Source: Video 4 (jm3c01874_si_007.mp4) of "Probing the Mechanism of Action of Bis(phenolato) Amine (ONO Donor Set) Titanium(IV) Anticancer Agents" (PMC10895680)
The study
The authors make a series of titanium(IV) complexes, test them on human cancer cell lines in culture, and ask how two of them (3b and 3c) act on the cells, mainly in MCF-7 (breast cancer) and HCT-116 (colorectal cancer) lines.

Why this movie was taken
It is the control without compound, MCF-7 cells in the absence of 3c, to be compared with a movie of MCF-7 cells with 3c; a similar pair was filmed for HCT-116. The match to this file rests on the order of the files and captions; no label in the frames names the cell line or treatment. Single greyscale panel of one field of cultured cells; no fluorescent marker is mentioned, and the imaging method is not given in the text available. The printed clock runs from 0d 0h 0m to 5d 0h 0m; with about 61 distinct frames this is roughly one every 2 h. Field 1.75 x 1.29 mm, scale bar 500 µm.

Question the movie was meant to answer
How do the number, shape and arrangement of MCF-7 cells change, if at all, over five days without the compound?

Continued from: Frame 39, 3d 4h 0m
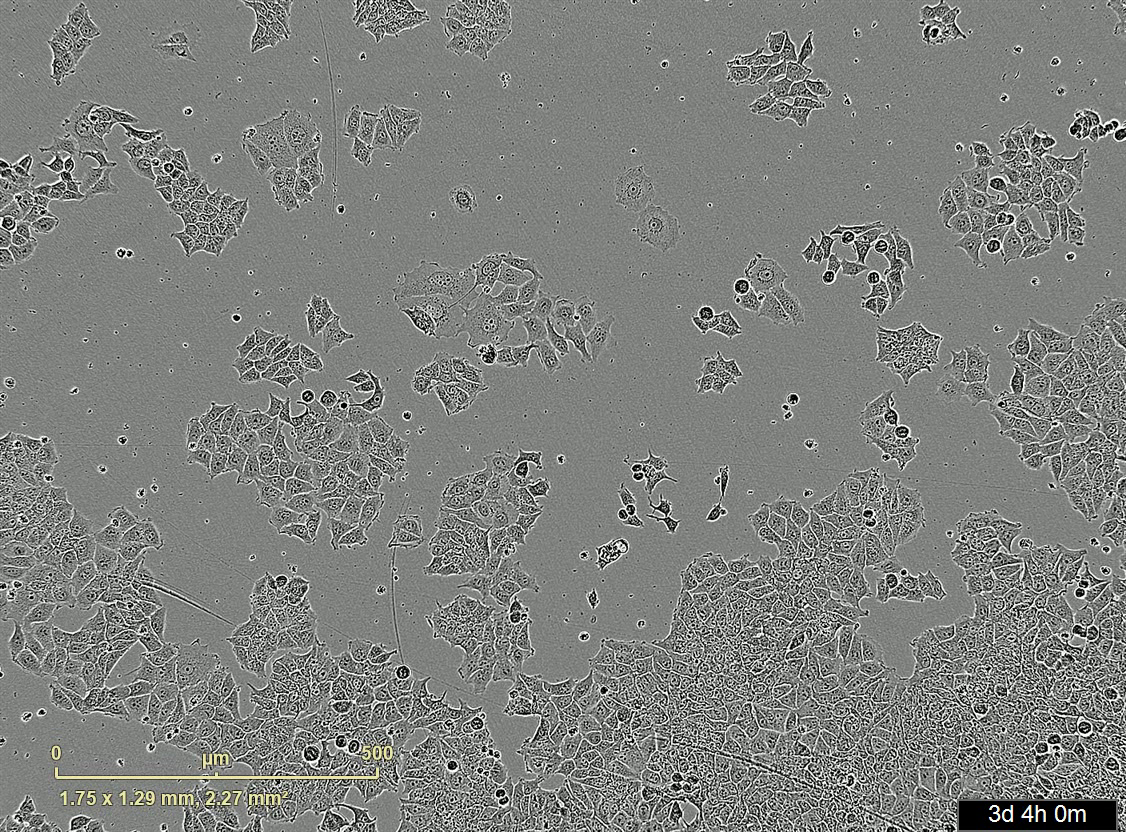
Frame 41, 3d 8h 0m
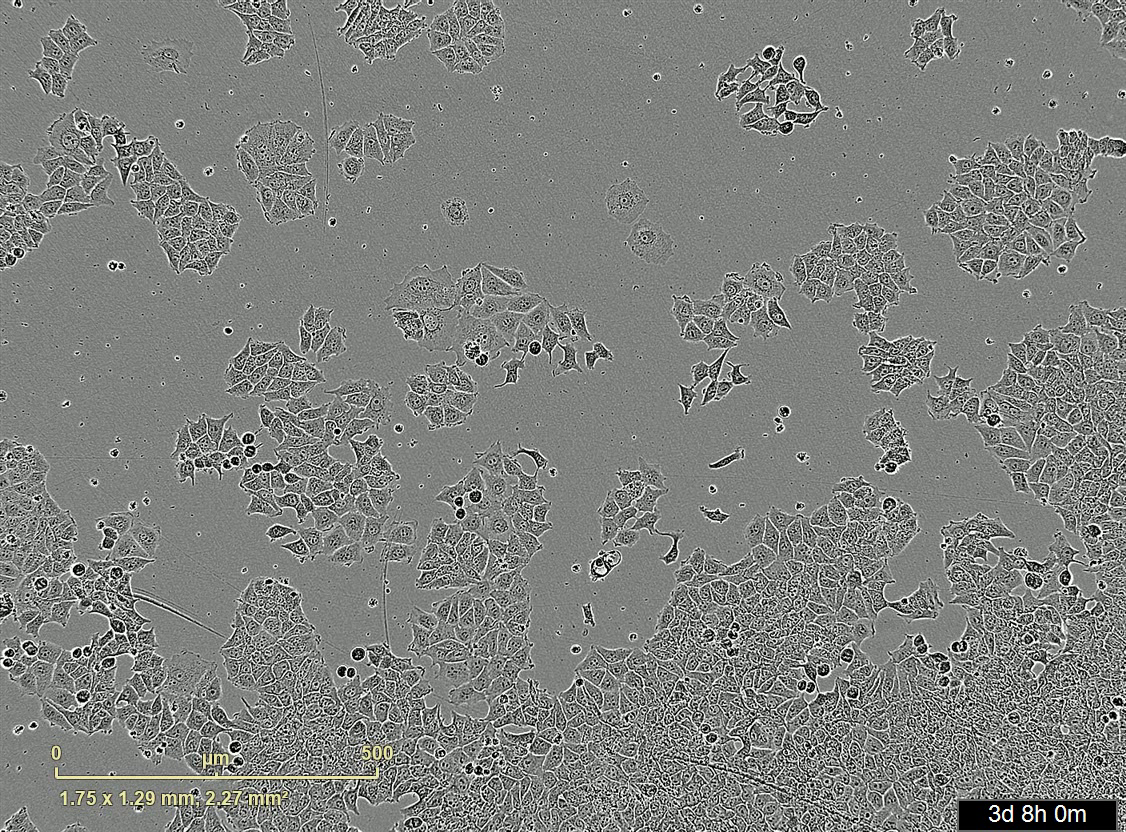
Mitosis continues in staggered bursts, and the arch of contracted cells at 3d 4h has resolved as division: its cells flatten into a fuller, more populous island by 3d 8h. The upper-right island likewise replaces its round cells with flat, packed ones. The scattered angular cells below mid-field have spread and drawn together into one cohesive island. Daughters therefore probably rebuild contacts within hours of loosening them.

Other groups are now in the loosened phase. The island near the top of the right half has contracted since 3d 4h into an open mesh of tapered and round cells, and a row of round cells marks a break in the large island left of centre.

The sheets loosen too. On the lower left, rounding begins by 3d 6h and gaps widen by 3d 8h; on the lower right, round cells line a fresh gap beside the bay. Rounding cells pulling away from neighbours under tension would explain this, though some death is possible. The two broad upper-middle cells remain two.

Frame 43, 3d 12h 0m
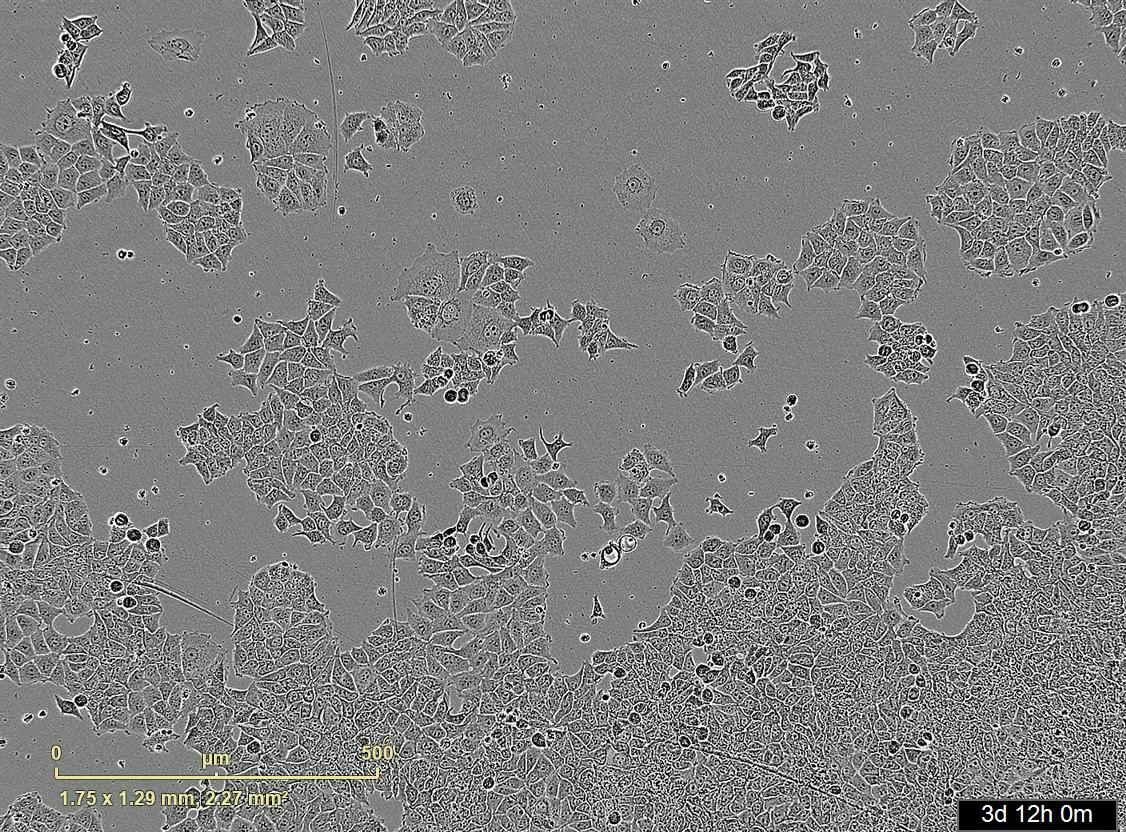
The sheets have largely repaired the gaps open at 3d 8h, which favours reversible mitotic loosening over death. On the lower left, most round cells are flat by 3d 10h and a packed sheet covers most of the opening by 3d 12h. The fresh gap on the lower right also closes, and the break in the island left of centre fills.

Fusion is accelerating cover too. An island above the right-hand sheet joins it as a tongue by 3d 12h, and the small island in the bay bridges to the bay's right-hand lobe. The remaining bay keeps a smooth, concave rim, perhaps reflecting an actin cable or a shared lamellipodial edge, neither resolved here.

Rounding moves on to other groups, including the island just above the tongue and the sheet's upper edge. The mesh-like island near the top partly closes at 3d 10h but reopens, so its recovery is slower. The two broad upper-middle cells remain undivided.

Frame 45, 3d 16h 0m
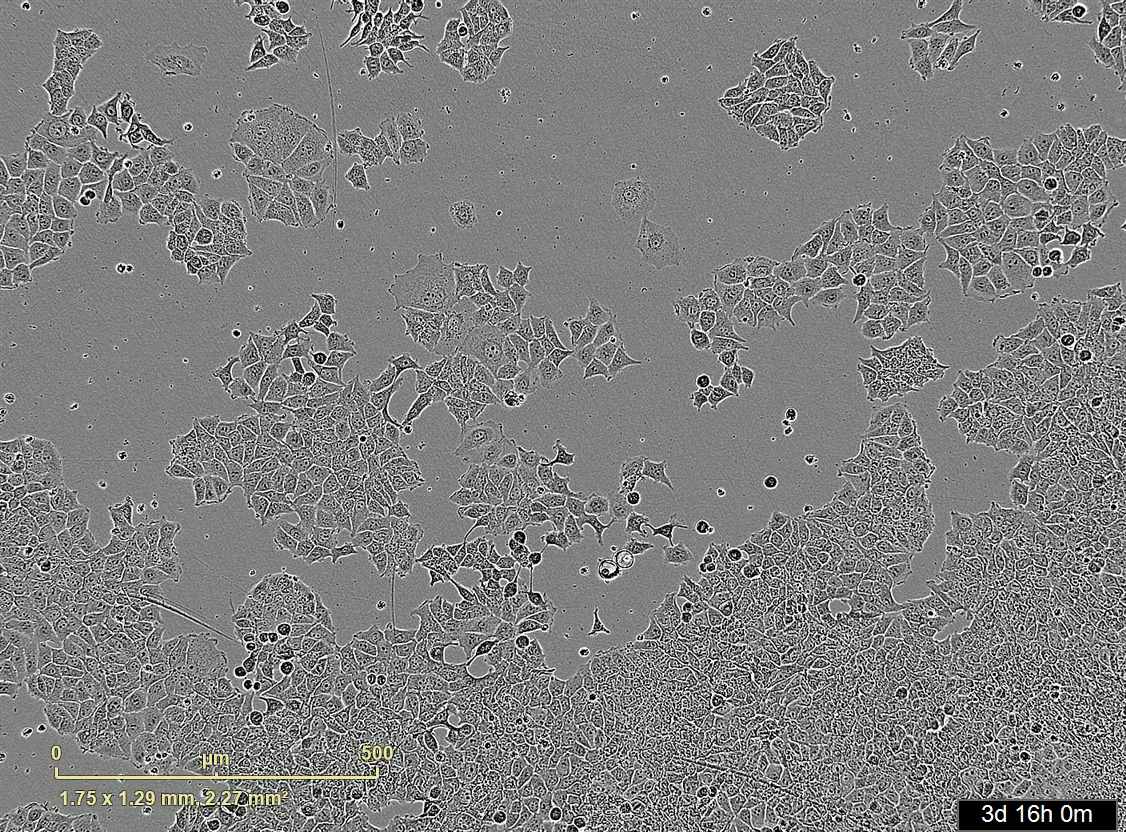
Mitotic loosening and sheet repair are again running side by side in different groups. The mesh-like island near the top of the right half is partly closed at 3d 14h and compact by 3d 16h, so its slow recovery was not failure. The island above the right-hand tongue rounds, contracts by 3d 14h, then becomes a mosaic of small flat cells, as completed division would give.

New rounding appears in the lower-left dome-shaped lobe and in the central column of the sheet, where gaps open. Thin strands tether some round cells there, probably retraction fibres that would guide respreading. Right of centre, two isolated angular cells become spindle-shaped by 3d 14h and round by 3d 16h, probably entering mitosis without neighbours.

The right-hand bay has largely filled, leaving small gaps beneath a narrowing channel, and the upper-right island now touches its neighbour. A top-edge island instead parts in two. The two broad upper-middle cells remain undivided.

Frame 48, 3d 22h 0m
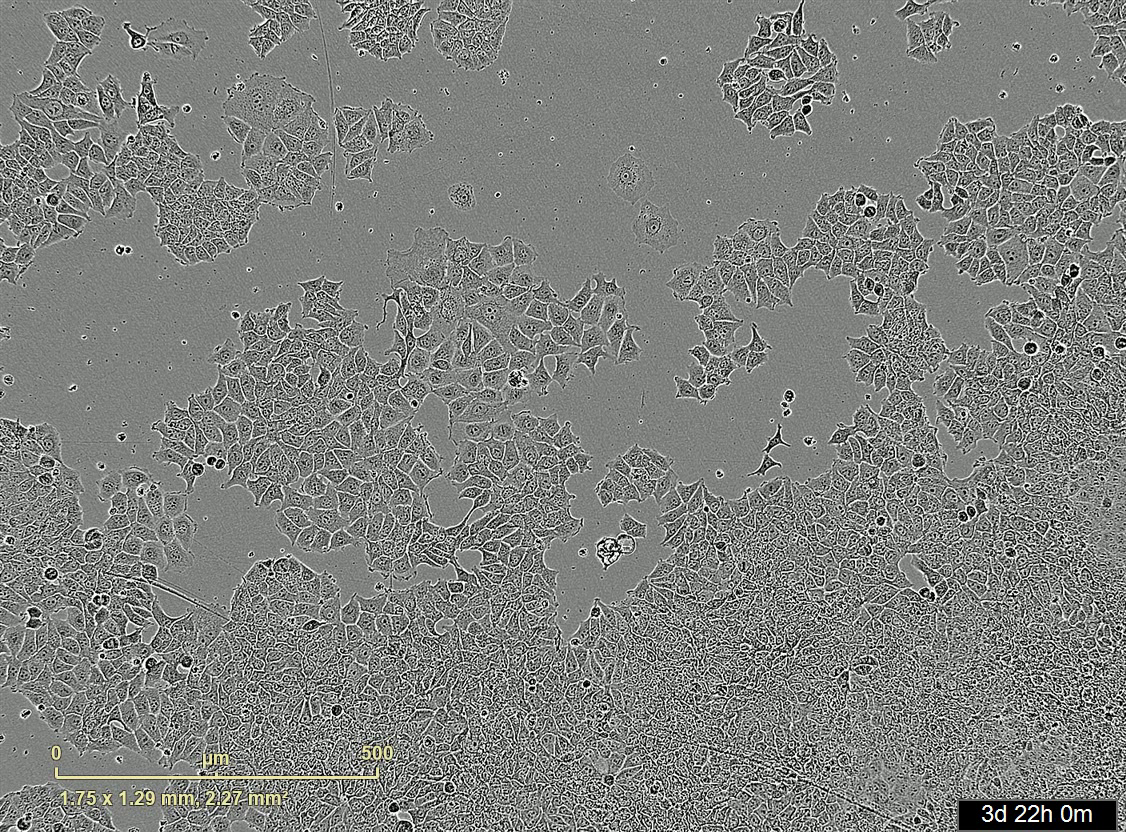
The lone round cell right of centre has divided: by 3d 18h it has become two touching angular daughters that later crawl slightly apart, so mitosis needs no neighbours. Mitotic loosening again resolves quickly elsewhere. The lower-left dome is flat by 3d 18h and the central column has mostly resealed by 3d 20h. The chain of islands in the right half and the upper-left islands round at 3d 18h and are largely respread by 3d 22h. The compact upper-right island now opens again, and round cells and gaps appear in the lower-left sheet.

Sheet margins meanwhile zip together. The bay's narrow channel bridges by about 3d 20h, trapping a hole that shrinks, while the island above joins the tongue first by a thin link, then broadly. Cells below pack into smaller outlines yet include round ones, so crowding has not stopped probable division.

A granular, bright clump near the central gap is probably dying cells, a local loss. The two broad cells remain undivided.

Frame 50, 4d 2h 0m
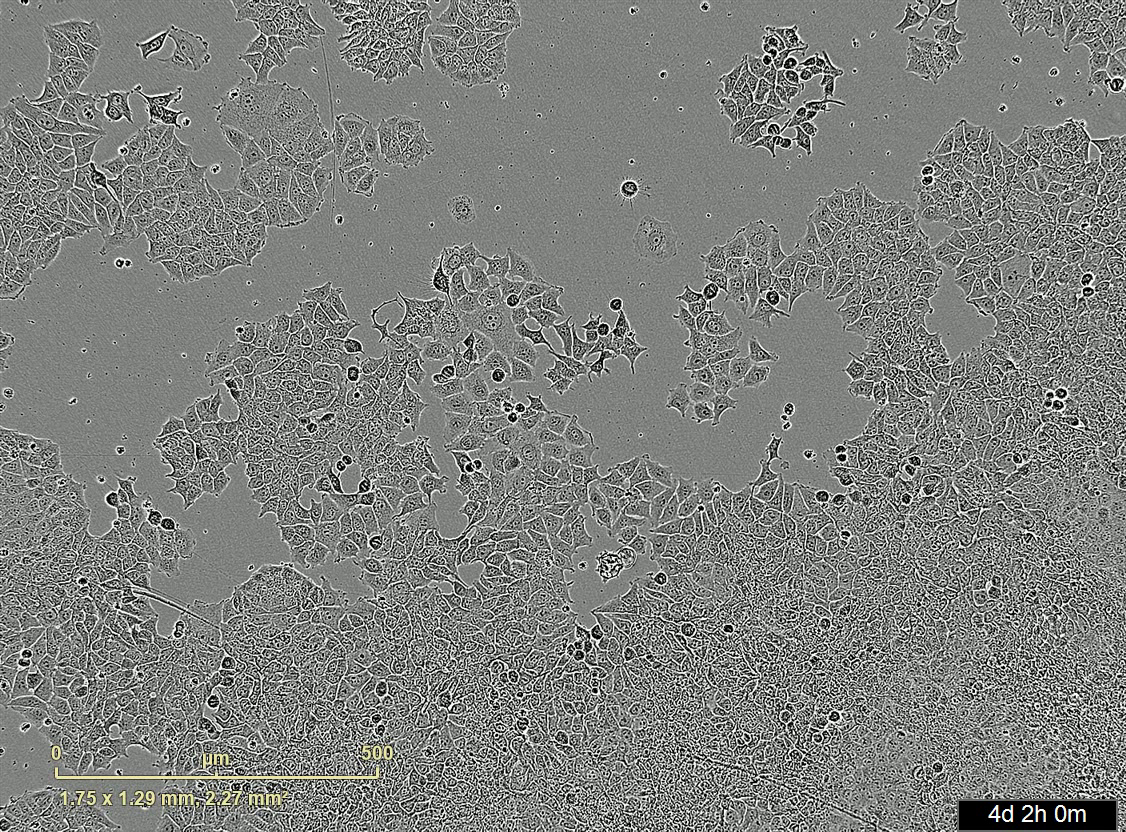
Proliferation and sheet closure continue, and the upper of the two broad sisters in the upper middle, undivided since their birth at 1d 18h, has now rounded. It is still flat at 4d 0h but by 4d 2h is a sphere ringed by fine radial strands, probably retraction fibres left as it enters mitosis. An interval of about 56 h, some four times that of faster cells here, makes it slow-cycling and weakens the suggestion of senescence, although division is not yet visible and death remains possible. Its sister stays flat.

Elsewhere, rounding along the lower-left sheet peaks at 4d 0h and has largely resolved by 4d 2h, while the upper-right island and the right end of the central island loosen into tapered and round cells.

Margins also keep merging. The hole trapped in the right-hand sheet has sealed by 4d 0h. The small island above the dying clump joins that sheet and then appears to bridge to the central column, enclosing the gap. One daughter of the lone cell reaches the sheet edge, so single cells are incorporated too.

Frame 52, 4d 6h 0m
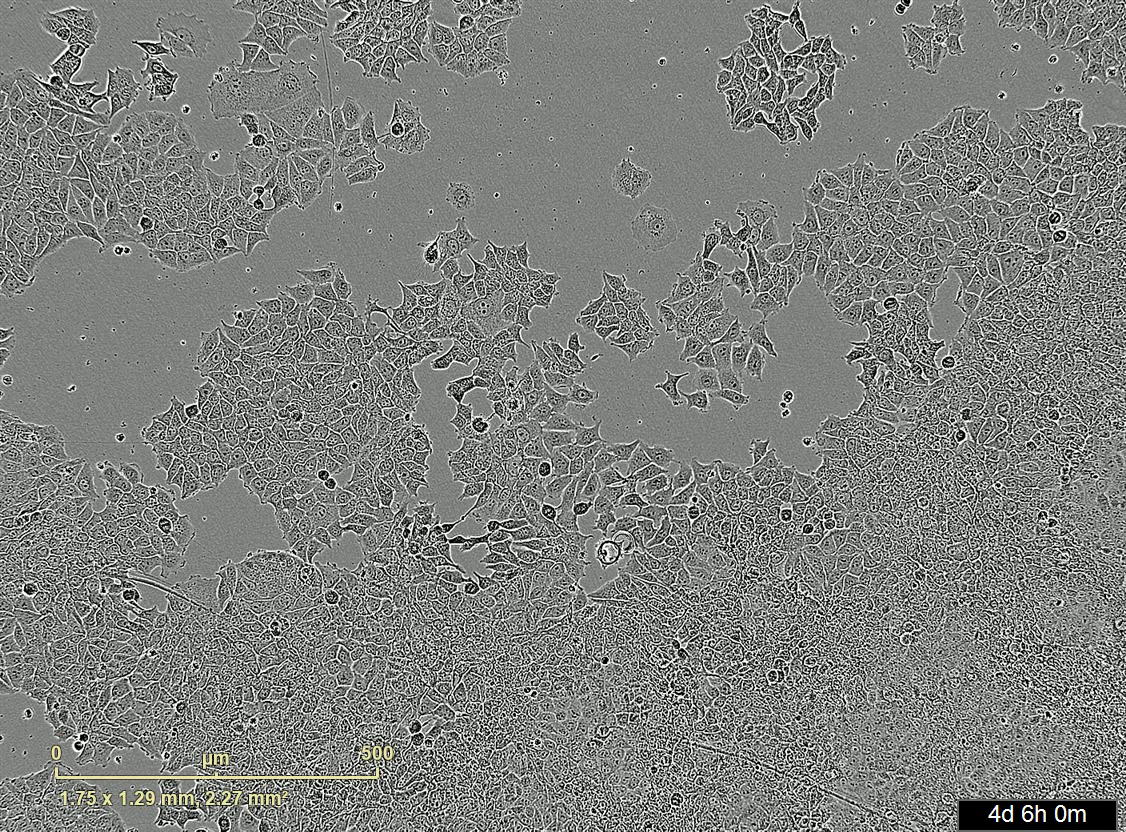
The upper broad cell has come through its rounding alive: the sphere of 4d 2h is angular and attached by 4d 4h and a flat, irregular patch by 4d 6h. That speed fits mitotic exit and further weakens senescence, but separate daughters are not clearly resolved, so failed cytokinesis remains possible. Its partner stays flat.

Loosened groups also recover. The contracted right end of the central island gathers by 4d 4h and becomes a separate, compact island by 4d 6h, so it re-formed contacts without rejoining its parent. The ring-like gap in the central left lobe fills, and round cells along the right-hand sheet's edge mostly give way to packed flat neighbours. Loosening moves to the base of the central cleft, where slender cells span a widening hole, probably under tension.

The upper-right island and its neighbour are now broadly fused, and the gap beneath narrows sharply. The clump near the central gap becomes a bright, ring-like body, consistent with continuing degeneration.

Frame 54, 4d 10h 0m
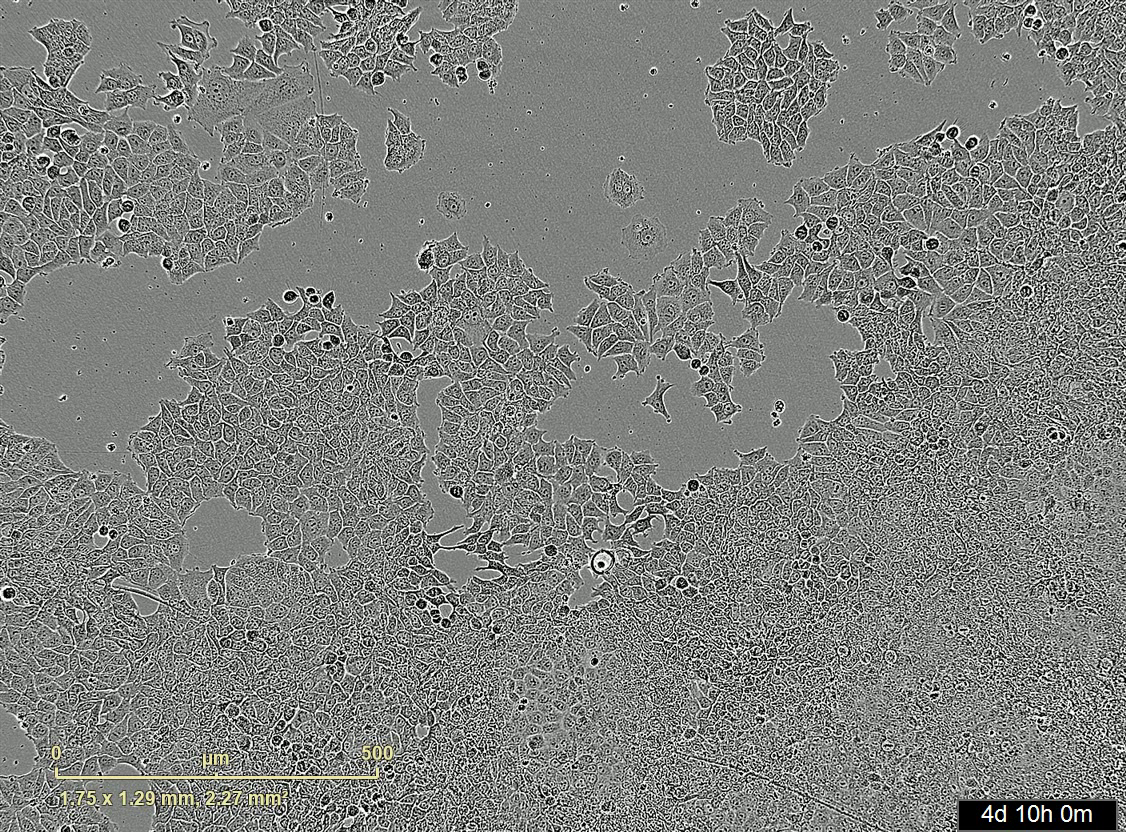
Mitotic loosening again resolves quickly at the right-hand sheet's edge: near the dying clump, about a dozen cells round by 4d 8h, and most are replaced by packed flat cells by 4d 10h, leaving small gaps probably bridged by daughters still respreading. The open, ring-like island near the top of the right half is compact by 4d 10h. Round cells then appear in the upper-right sheet, the top-edge islands and the crest of the left-hand dome, so division probably continues despite crowding.

The dome and the lower-left sheet now fully enclose the hole beside them, already separate from the open bay at 4d 6h. It shrinks from about 17,500 to 10,000 µm² in 4 h behind smooth margins, as advancing edges would produce. The separated central island now meets its former parent again, while one cell is left alone below.

The hole under the central cleft instead widens slightly by 4d 8h and stays open between slender cells, so tension there may be slower to relax. The upper broad cell is flat again, without resolved daughters. The dying clump is now a swollen, ring-like body, probably a blistered membrane.

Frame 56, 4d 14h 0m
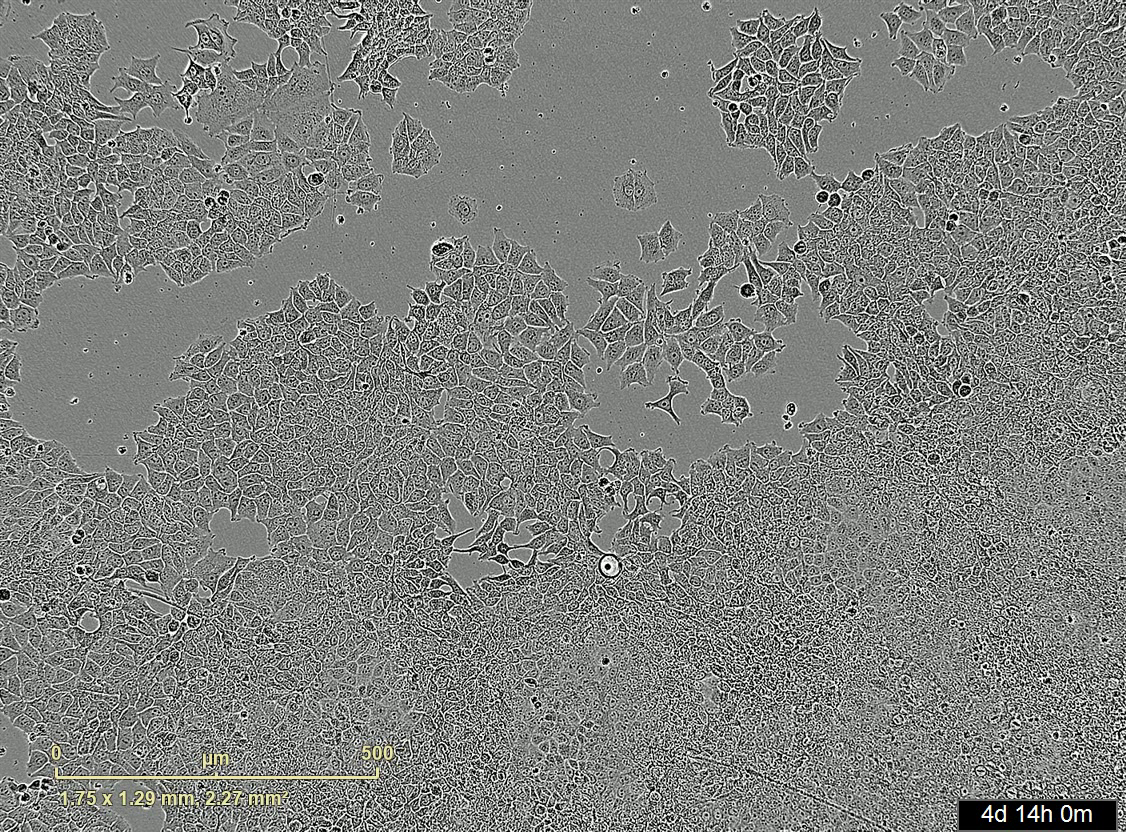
Division is now pulling the remaining islands toward one sheet, and a slow-cycling cell gives a clear example. The lower of the two isolated broad cells beneath the compact top island, sister of the one that rounded at 4d 2h, is flat at 4d 10h, a sphere at 4d 12h and two angular neighbours by 4d 14h. Both sisters have thus re-entered mitosis, about 56 and 66 h after their birth at 1d 18h, so neither was permanently arrested. Paired spheres near the base of the central column at 4d 12h, and many round cells in the upper-left island, likewise give way to flat cells, and the dome's crest has respread.

The cleft between dome and central column zips up from the top, leaving a slit, probably because facing edges meet and rebuild junctions. Its wide base stays open between slender cells, where tension may oppose closure. The smooth-edged hole beside the dome halves, from about 10,000 to 5,000 µm².

Cells seal the gap beneath the dying body by 4d 12h, but another persists above it. The compact top island loosens and extends to the sheet's edge.

